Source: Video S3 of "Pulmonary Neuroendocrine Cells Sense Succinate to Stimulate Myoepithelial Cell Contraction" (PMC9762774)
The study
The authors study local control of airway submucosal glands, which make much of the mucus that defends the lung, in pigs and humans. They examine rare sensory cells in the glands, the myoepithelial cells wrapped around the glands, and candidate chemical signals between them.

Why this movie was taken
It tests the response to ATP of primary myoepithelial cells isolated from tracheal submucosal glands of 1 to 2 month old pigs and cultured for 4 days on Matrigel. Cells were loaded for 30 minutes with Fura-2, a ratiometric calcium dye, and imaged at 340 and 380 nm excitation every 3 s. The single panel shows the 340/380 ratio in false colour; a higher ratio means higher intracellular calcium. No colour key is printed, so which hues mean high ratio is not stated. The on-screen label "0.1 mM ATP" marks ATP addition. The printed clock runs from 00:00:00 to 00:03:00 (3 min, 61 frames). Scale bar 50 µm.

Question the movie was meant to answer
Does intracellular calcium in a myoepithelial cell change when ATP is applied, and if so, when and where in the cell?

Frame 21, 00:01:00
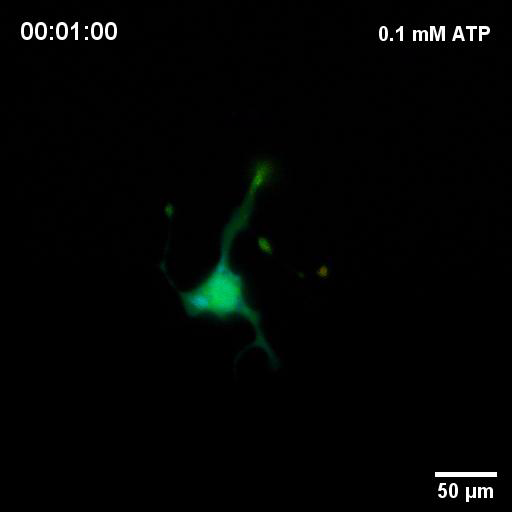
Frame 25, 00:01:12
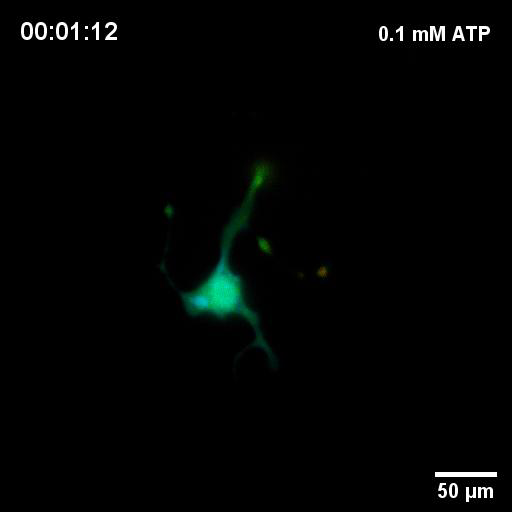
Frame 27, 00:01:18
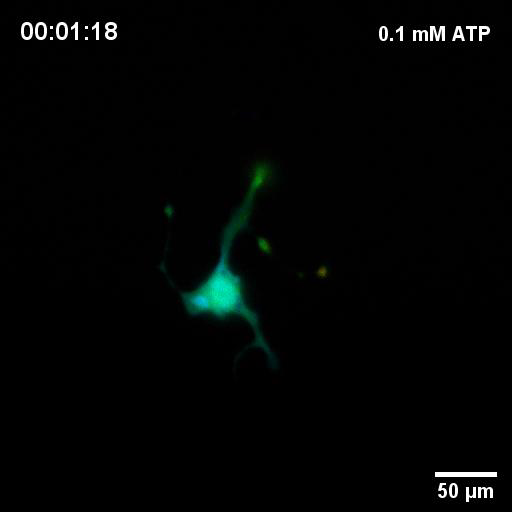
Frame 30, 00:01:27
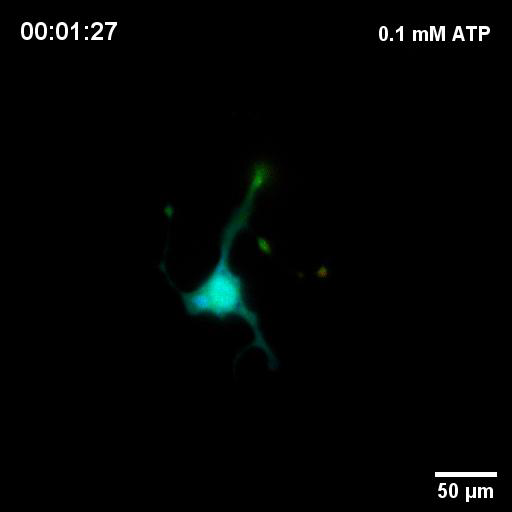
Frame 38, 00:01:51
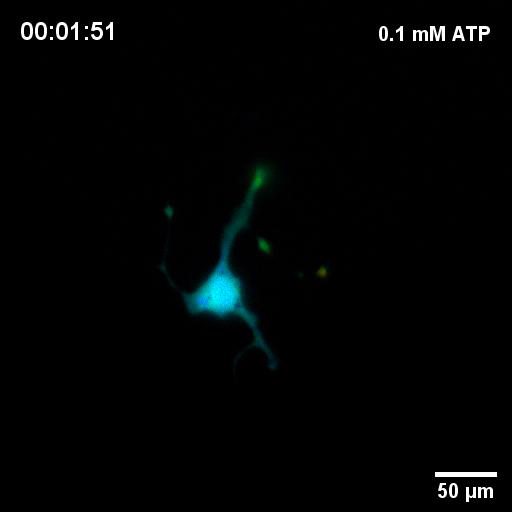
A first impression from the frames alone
The contracted shape outlasts the calcium signal. Seen: after the ratio shift at frames 12 to 13, the flank retracts, the forked process straightens and the body becomes compact. These changes begin around frames 18 to 21, when calcium is already declining. The shape holds to frame 61, although the body's ratio is back at its starting value by frame 46. Known: myosin can stay phosphorylated after calcium falls, for example when Rho kinase inhibits myosin phosphatase. Inference: a brief ATP pulse may be turned into longer tension, which would suit sustained squeezing of a gland. Released adhesions that simply failed to re-form would look the same.

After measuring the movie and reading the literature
One gland cell stays retracted after calcium falls
In one cultured gland-squeezing cell, parts that pulled in after ATP had not moved back when its calcium colour returned to the starting value, but the movie ends 45 seconds later, no force was measured, and some of the shrinkage may have begun before ATP.

Myoepithelial cells squeeze airway glands, and this movie follows one of them through an ATP-evoked calcium rise. The first reader proposed that the contracted shape outlasts the calcium signal, hinting at tension held after calcium has gone. The evidence is one cell, and the tests that would show held tension (force, phosphorylated myosin, inhibitors, ATP washout) were not done and cannot be run on a movie.

One check that could be run went partly against the finding. The cell was already shrinking slightly in the 30 s before ATP. Extended linearly, that trend would account for 49-86% of the later loss of body area and 32-66% of the movement of its flank and lower edge. The 11-15% area loss at matched hue is therefore not clean evidence of an ATP effect, and the area also begins to rise slowly after frame 46. Compactness, measured as solidity, did not increase.

Two features survive. The end of the upper process and the neck of the fork each moved about 5.5 µm, with no matching earlier trend and with nearby spots as reference. They moved while calcium was declining, from about frames 16-21. The body's colour re-entered its starting range at frame 46, and by frame 61 neither feature had come back; the neck had crept further in. The fork ended straighter than it began.

That is a retraction not reversed within 45 s. The ratio was still falling at the end, two small spots recovered late or not at all, and the ATP label stayed on, so no brief pulse was shown. Held tension and edges that simply failed to re-spread look alike here.

In S4, without calcium imaging, 2 of 4 ATP-treated cells retracted over about ten minutes and did not re-spread, the other two changed little, and 0 of 3 cells with the P2Y1 blocker retracted by eye. Drift and defocus in the blocked panel prevented a numerical comparison.

The paper plots calcium decaying over 2.5 min (Fig 7D) and area still reduced at 5 and 10 min (Figs 7E/F; outlines in Fig S7D), so the result is nearly in print, though not within one cell. The nearest other paper shows similar shrinkage of lacrimal myoepithelial cells after a calcium rise (PMC8626846). Rho-kinase-dependent holding is known in stellate cells.

I conclude that retraction of two processes persisting past calcium recovery is seen in one cell. Its cause and any lasting force are untested, and its kind is familiar.

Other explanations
1. Active tension held by Rho kinase or inhibited myosin phosphatase after calcium recovers. About 0.15. For: known in other cells; fork straighter than before, neck still creeping inwards. Against: area begins to rise again, fork bow slackens slightly (not significant, p=0.2); no force data.
2. Passive failure to re-spread after adhesions release. At least as likely as 1, not separable here, and part of the best explanation. For: very slow re-expansion of area. Against: nothing decisive.
3. Calcium not truly recovered. About 0.15. For: hue still moving at frame 61; one spot never returns (0.290 against 0.359), one only at frame 53; fork tip turns greener late (0.567 to 0.489); paper's mean ratio is still about 1.4 at 180 s (Fig 7D). Against: body core, lobe and upper process at starting ratio by frame 48.
4. Spontaneous creep already under way. About 0.1 as the whole cause, but a large possible share of the area and flank change (32-86%). Against as whole cause: upper end and neck had no such trend.
5. Mechanical effect of addition or refocus. About 0.05-0.1. For: frames 12-14 jump and blur, no vehicle movie. Against: spots return while retraction continues for over a minute; no area loss with 5-HT or CGRP additions (Fig 7E).
6. False colour or threshold artefact: unlikely, by matched-hue comparison.

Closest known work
Nearest: PMC8626846 (opened in passages). Mouse lacrimal myoepithelial cells: Fura-2 calcium rise to oxytocin and about 11.5-12% size loss at 20 min, against about 2.5-2.8% spontaneous; contraction described as detaching from the dish and reducing in size. Same cell type class and effect size. Left as new here: calcium and shape followed together in one airway-gland cell after ATP, n=1.
PMC9762774 (source, opened in passages): same preparation; calcium and area plotted separately.
PMC8330899 (opened in passages): single stellate cells contract slowly and sustainedly to endothelin; in Ca2+-free medium the sustained part needs Rho kinase. Same principle, other cell, force-like readout.
PMC3378528 (opened in passages): transient Rho activity with sustained myosin phosphorylation in thrombin-treated endothelium; the first reader's mechanism elsewhere.
PMC8458779 (opened in passages): ATP raises calcium in rat lacrimal myoepithelial cells; no shape time course in what I read.
PMC4503816 (opened in passages): calcium and contraction together in myometrium, relaxation slower after oxytocin.
PMC10657463 (opened in passages): sweat-gland duct contracts and then relaxes, so persistence is not general.

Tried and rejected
Area relative to peak brightness misleads in frames 12-16 (apparent swelling to 3484 px). My first reading, that creep explained at most half of the flank shift and that body area was clean evidence, did not survive trend correction. S4 texture area and patch correlation did not separate the arms because the MRS2500 panel drifts and defocuses at frames 11-13, so S4 counts are by eye. Fork-tip position was unreliable. One search on mammary calcium imaging returned nothing relevant.

